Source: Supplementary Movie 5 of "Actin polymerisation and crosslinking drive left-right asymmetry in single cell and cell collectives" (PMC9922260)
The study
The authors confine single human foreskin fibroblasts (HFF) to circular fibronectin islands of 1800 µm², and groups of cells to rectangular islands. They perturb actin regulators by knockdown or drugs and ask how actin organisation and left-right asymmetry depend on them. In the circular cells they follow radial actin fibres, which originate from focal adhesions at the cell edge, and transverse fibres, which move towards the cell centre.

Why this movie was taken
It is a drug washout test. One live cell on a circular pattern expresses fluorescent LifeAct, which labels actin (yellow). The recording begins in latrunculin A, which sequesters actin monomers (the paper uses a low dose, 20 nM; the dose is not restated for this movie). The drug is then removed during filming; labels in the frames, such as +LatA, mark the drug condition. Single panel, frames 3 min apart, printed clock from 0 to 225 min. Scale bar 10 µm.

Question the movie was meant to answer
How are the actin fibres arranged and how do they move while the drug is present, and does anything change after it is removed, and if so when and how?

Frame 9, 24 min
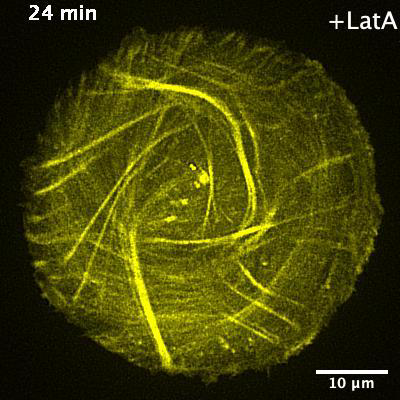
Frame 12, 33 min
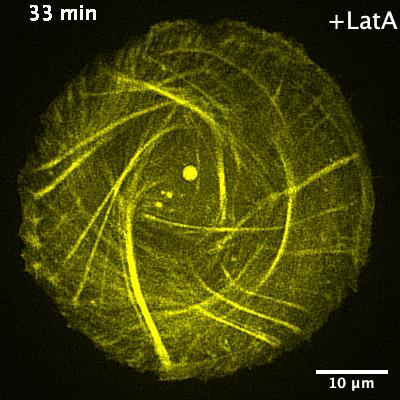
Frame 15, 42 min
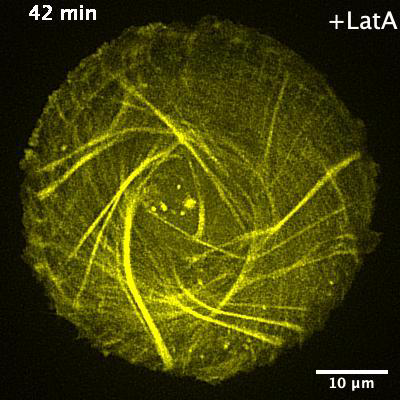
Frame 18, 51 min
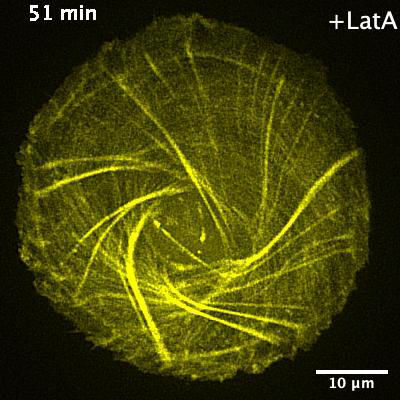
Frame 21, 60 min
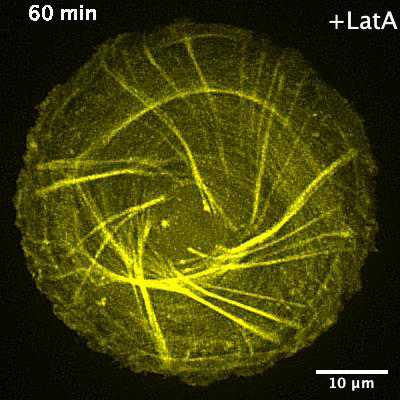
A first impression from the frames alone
The same edge anchorage sites appear to serve both swirl directions. Seen: the right-hand radial fibre's outer end sits at nearly the same place from about 24 to 90 min, reappears there at 105 min and stays close to it to the end. The left pair holds its outer ends from about 24 to at least 108 min. Inner parts meanwhile sweep clockwise and later anticlockwise. Identity across the 93-102 min gap is inferred from position. Established: many adhesions in migrating cells turn over within tens of minutes. Inference: handedness can flip without replacing the adhesions, so the switch probably lies in filament assembly, crosslinking or the transverse network, not in the adhesion layout.

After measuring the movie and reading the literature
Actin swirl can reverse on the same anchors
In two fibroblasts, one after drug removal and one after drug addition, some radial actin cables kept their outer ends at nearly the same edge sites while their inner parts swung across to the opposite tilt.

First, what cannot be tested here: neither reversal movie carries an adhesion marker, so 'same anchor' means the same actin attachment site, and the cause of the switch is open.

Within that limit the observation is real. I unwrapped the cell around its centre and followed fibres at the edge and further in. At the edge the tracks are almost straight in time; further in, the fibres sweep clockwise and then anticlockwise. The right-hand fibre keeps its outer end at 343 to 339.5 deg while its tilt goes from +27 to -38 deg. It changes sign at about 123-129 min, in continuous imaging, so the washout gap does not matter for that step.

For the whole edge, 16 of 21 sites persist from just after washout into the anticlockwise phase; breaking identity by rotating later frames gives at most 13. By a strict rule (more than 5 deg on each side of radial, smooth trace), only 3 of those 16 flip, since many were already near radial by then. In Movie 4, where LatA is added, 20 of 35 sites persist (null at most 16) and 7 of 17 scorable fibres flip strictly, in the opposite direction. That is two cells, one per direction.

Several results narrow the claim. The left pair is followed safely only to about the start of the washout record. Only 10 of 28 sites from the clockwise peak survive to the anticlockwise phase. Position-only matching from frame 31 to 76 is at chance. Persistence across Movie 4's own drug gap is not significant (p=0.07). Some persistent fibres do not flip. Anchors slip 1-4 deg with the swirl.

The inner actin begins to turn anticlockwise at 45-60 min, while +LatA is still printed; mean tilt crosses zero only after washout. One cell cannot separate recovery, oscillation and timing.

The interpretation is half supported. Replacing all anchors is not required. That the switch lies in assembly, crosslinking or the transverse network does not follow, because a change inside retained adhesions fits too. Movie 7 (undrugged, ellipse) shows that VASP-marked edge sites can last hours, which makes retained adhesions plausible, not proven.

The paper (PMC9922260) reports both reversals but, in the text, Figs 3 and 9 and Supplementary Figs 8 and 13 that I opened, not the fate of anchors. Fibres tilting from focal adhesions is its established picture; crossing zero on a retained site is the modest addition. Paxillin imaging through washout would decide it.

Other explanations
1. Adhesions dissolve and re-form at the same spots (fibronectin irregularities). For: no adhesion marker. Against: fibre ends followed without a gap through the flip in both movies. About 15%; not excluded.
2. Chance linking among closely spaced sites. For: spacing gives 8-11 chance tracks; position-only matching over 31 to 76 is at chance; Movie 4 gap p=0.07. Against: gap-free counts exceed every rotated null (16 vs max 13; 20 vs max 16). Rejected for the group, not for each fibre.
3. A neighbouring fibre takes over. Likely for the left pair after frames 36-44 and for tracks with jumping traces (in Movie 5, 2 of 5 strict flips fail the smoothness rule). Unlikely for the right fibre.
4. Splice, repeat or drift artefact. Only title cards 32-35 repeat; centre stable within about 4 px. Rejected.
5. The island edge pins fibre ends. It fixes radius, not angle; contributes but does not explain stable angle.

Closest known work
Nearest: PMC9922260 (source, opened in passages): same cells and same reversals, fibres rooted at focal adhesions. Left as new: that individual fibres change tilt sign on a tracked edge site, and how many do.
PMC6432717 (opened, passages): fibroblast radial fibres anchored at focal adhesions all tilt one way; low LatA gives clockwise swirl in keratinocytes. No same-anchor reversal in the passages read.
PMC12387757 (opened, passages): Caco-2 rotation independent of chiral stress-fibre assembly; different cell, no handedness reversal on tracked anchors found.
PMC10942803 (opened, passages): LatA reverses C2C12 chirality; no anchor tracking found.
PMC6639384 (opened, passages): mean adhesion lifetime 55 +/- 6 min (U2OS/MDCK paper), earlier reports 20-90 min; several sites here last longer, though a site is not proven to be one adhesion.
Tee et al. 2015, the original tilting description, was not opened.

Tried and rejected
Automatic tip-radius measure: too noisy, not used. Position-only matching over long intervals: chance for 31 to 76. The raw sign-flip counts (8 of 16 in Movie 5; 14 of 20 in Movie 4) were inflated by small angles and jumping traces; replaced by the strict counts. Innermost ring velocity in frames 1-6 may be aliased, not used. Turnover check: Movie 1's edge kymograph shows sites appearing and vanishing over hours, and the rotated-after-cut null shows that the linker drops when identity is broken. Movie 7 VASP edge tracks: median 63 min, 23% at least 150 min, undrugged cell. Missing test: adhesion marker through washout. Literature: 8 searches in all, nothing closer.

